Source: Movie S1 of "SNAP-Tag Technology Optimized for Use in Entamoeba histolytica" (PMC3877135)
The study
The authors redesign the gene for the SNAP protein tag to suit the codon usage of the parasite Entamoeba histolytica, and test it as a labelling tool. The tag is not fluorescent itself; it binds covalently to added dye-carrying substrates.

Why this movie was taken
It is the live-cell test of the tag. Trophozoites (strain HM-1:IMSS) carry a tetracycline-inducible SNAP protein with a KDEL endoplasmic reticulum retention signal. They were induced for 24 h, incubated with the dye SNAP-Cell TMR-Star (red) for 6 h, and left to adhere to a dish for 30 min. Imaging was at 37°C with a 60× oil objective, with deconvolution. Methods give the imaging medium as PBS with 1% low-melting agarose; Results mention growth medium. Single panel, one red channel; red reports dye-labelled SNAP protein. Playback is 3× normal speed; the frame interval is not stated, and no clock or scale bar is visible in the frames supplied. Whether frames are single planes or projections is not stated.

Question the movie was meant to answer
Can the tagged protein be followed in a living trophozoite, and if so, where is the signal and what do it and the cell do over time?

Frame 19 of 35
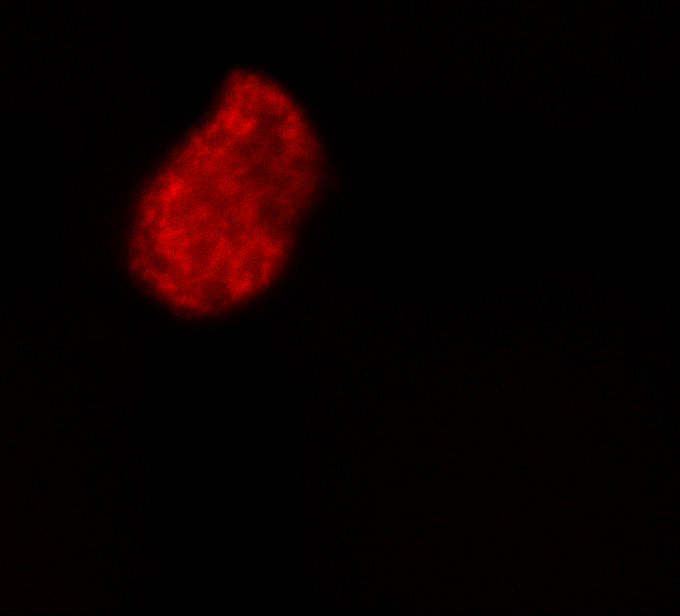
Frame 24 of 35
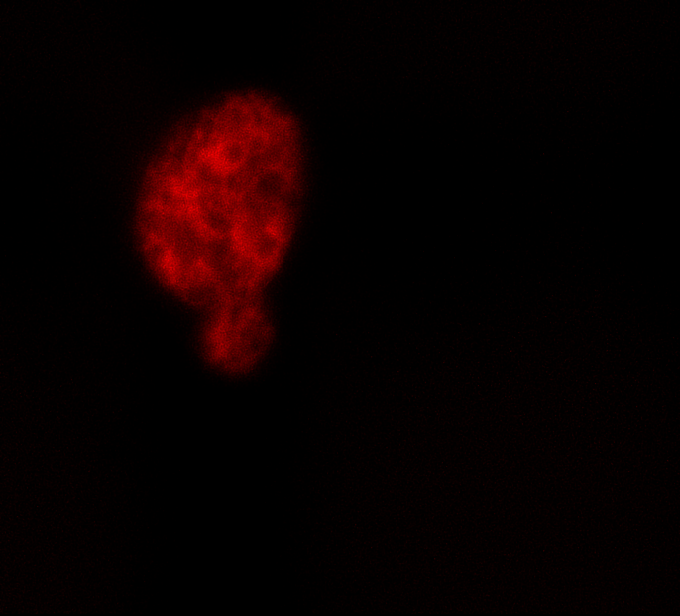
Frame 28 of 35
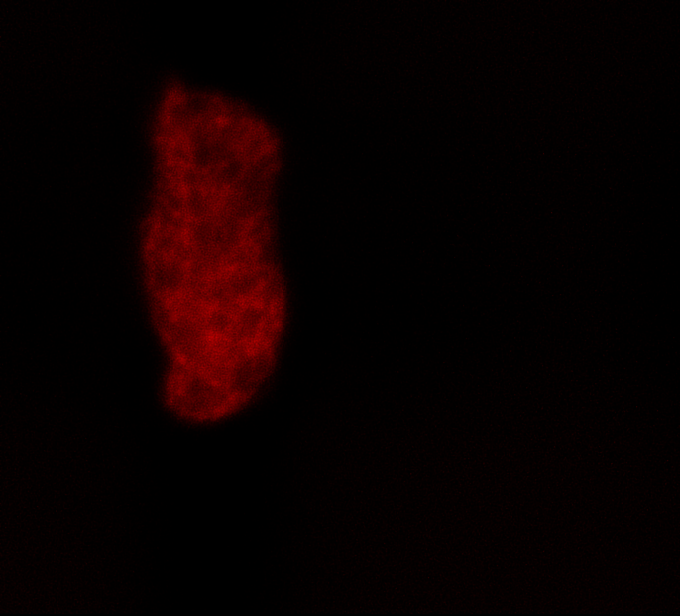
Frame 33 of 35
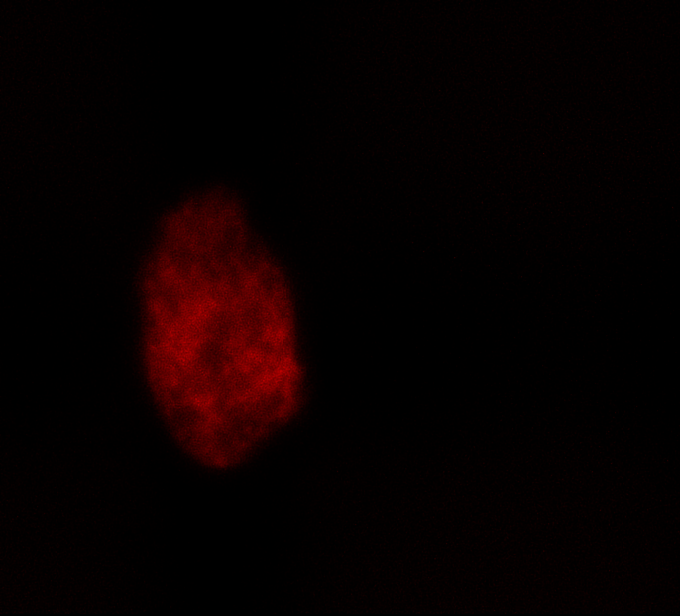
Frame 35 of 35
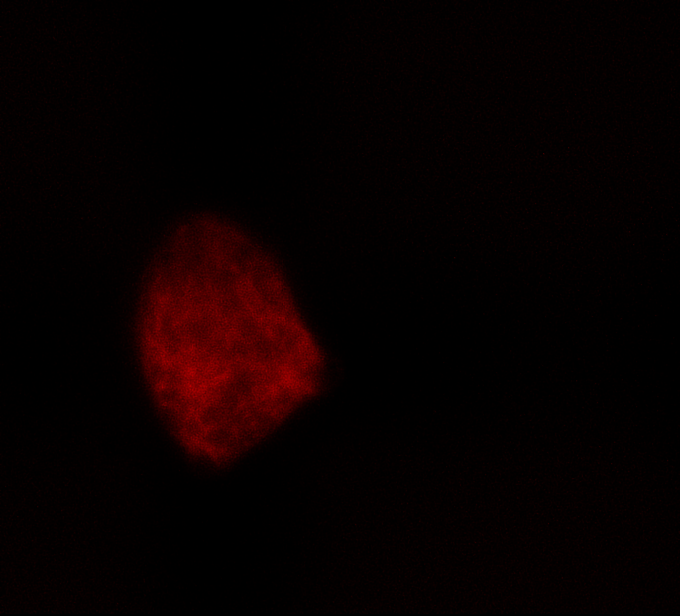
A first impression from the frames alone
A bright patch of labelled SNAP stands on the flank before the next front opens there. Seen: as the front makes its last advance, labelled SNAP is brightest along one stretch of flank (clear in 30-32). The shoulder juts from nearly the same place in 33 and becomes the angular lobe of 34-35, whose base stays bright. The patch is therefore visible before the outline bulges, so it is not simply label filling a finished lobe. Inference: ER-rich cytoplasm may pile up against the cortex where flow is about to break out, or ER may be positioned there early, for example as a local calcium store; either would make ER density an early marker of turning. A thicker local cell body could give the same brightness. This is one event, and an earlier bright flank bulge (about 4-8) was absorbed instead of becoming a lasting front, so brightness alone does not predict a front.

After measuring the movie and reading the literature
Bright flank patch precedes one lobe, once
In one crawling amoeba a bright patch of endoplasmic reticulum label sits on the flank two to three frames before a lobe grows there, but this is one event of five in one cell, bright edge sites in general are followed by outgrowth about as often as any other site, and the patch is most likely cytoplasm carried there by the cell's own movement.

Whether this patch means anything for turning cannot be decided here: there is one cell, one lobe, one channel and no measure of cell thickness.

What is seen is sound. A trophozoite with labelled endoplasmic reticulum crawls down the field, stalls, and pushes an angular lobe from its right flank. That flank is bright first. The patch peaks at 1.77 times the cell median in frames 29-30 and 1.92 in 31-32, and the rim beside it is about 70% brighter than rim at equal depth elsewhere in the lower body. The outline then moves out 21 px within three frames of frame 31. Saturation, repeated frames and focus change do not explain it.

Two details soften the order. A matching bright spot exists from frame 27 and shifts down and right with the body. And the flank was already moving out in frames 26-31, paused, and resumed, so the patch precedes the corner but not the widening.

Counting the rest of the movie gives a mixed answer. At an outgrowth threshold of 14 px there are five episodes; only the reported one starts in the brightest tenth of the rim, and the others rank 0.72, 0.53, 0.10 and 0.21. At 18 px, however, four of five start in the brighter 30%, which goes against my reading. From the other side, 3 of 11 bright patches were followed by outgrowth, or 3 of 4 of the strongest, all three from frames 26-29; per frame and site the rate is 26.5% for bright sites and 23.8% for any site. A bright top-flank patch chained over frames 1-11 led to no outgrowth of that size.

A simple cause would give this loose link: the advancing side is brighter than the tail. Brightness goes with past advance (-0.271 in the mirrored measure) nearly as strongly as with later advance (+0.303), and removing one front-rear gradient leaves 0.112, at the edge of chance. A harsher correction also erases the visible case, so it proves nothing.

I therefore favour transport of reticulum-rich or thicker cytoplasm to a flank that was already widening (about 70%). That cause is inferred. A reticulum or calcium signal for turning is not excluded but has one event behind it.

The paper reports none of this; Figure 3 is a single live still with uneven label. The nearest work opened shows reticulum displaced from the hyaline front of moving Dictyostelium. What is new is one description in one Entamoeba cell: low interest.

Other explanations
(1) Thickness or out-of-focus light alone: one channel, plane or projection not stated; steeper rim gradient beside the patch (0.100 v 0.061, frame 31) only scales with brightness. Not separable; about 40%, overlapping with the best explanation. (2) ER density or an ER calcium store marks the coming front. For: frames 29-35; 4 of 5 large onsets in the top 30% and 3 of 4 strongest patch episodes followed by outgrowth. Against: at the 14 px threshold first-onset ranks are 0.72, 0.53, 0.10, 0.21, 0.97 (median 0.53); at any threshold only 1 of 5-7 is above 0.9; 8 of 11 patch episodes at 1.25 or more had no outgrowth of 14 px, including the top-flank patch chained over frames 1-11 (at most 10.7 px); inside one long episode the big lobe starts after frame 8 at almost the dimmest rim (0.58, rank 0.01). About 7%. (3) Chance: any rim site-frame has a 23.8% rate of outgrowth; about 25%, overlapping. (4) Saturation, splice, focus jump, bleaching: a check argues against; under 3%.

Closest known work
Nearest opened: PMC13064307 (passages), ER marked with calnexin in moving Dictyostelium; the ER is displaced from the hyaline front, most in coronin-null cells. Same: ER label watched against amoeboid protrusions. Differs: front is ER-poor; no ER patch before a protrusion in the passages read. PMC11236710 (passages): ER-plasma membrane contacts denser at the back of migrating animal cells and suppress signalling there; measures contacts, not bulk ER. PMC6391022 (passages): cytoplasm flows into blebs as they inflate in zebrafish germ cells; no ER patch. PMC10217974 and PMC5986921 (passages): Entamoeba motility and actin, nothing on this in the passages read. PMC5532237 (abstract opening only): geometry can predict Dictyostelium bleb sites. Left as new: only a single-cell description, in E. histolytica, of a moving ER-label patch lying at a flank before one lobe. Searches were limited to the open PMC subset.

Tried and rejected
Raw rim brightness against later edge displacement is significant (0.28-0.33); not taken as prediction because earlier displacement gives the mirrored value (-0.25 to -0.27) and one front-rear gradient removes most of it. Residuals with two harmonics and local shape give about zero overall and negative values late, but the two-harmonic form fails the positive control of frames 31-34, so it is not used as a refutation. My first draft said most other protrusions start at average or dim rim; the count withdrew that as a general statement: it holds for 3 of the 4 other episodes at 14 px (0.10, 0.21, 0.53; the other 0.72) but for only 1 of 4 at 18 px (0.21; others 0.72, 0.73, 0.82). Frame-level onsets after frames 3, 26, 28 and 29 were also bright (ranks 0.72, 0.94, 0.82, 0.95). Edge gradient as thickness proxy: uninformative. Lab-fixed disc rising 0.69 to 1.68 in frames 26-31: partly the cell moving into it. Episode numbers depend on threshold and chaining, so no p value is given.

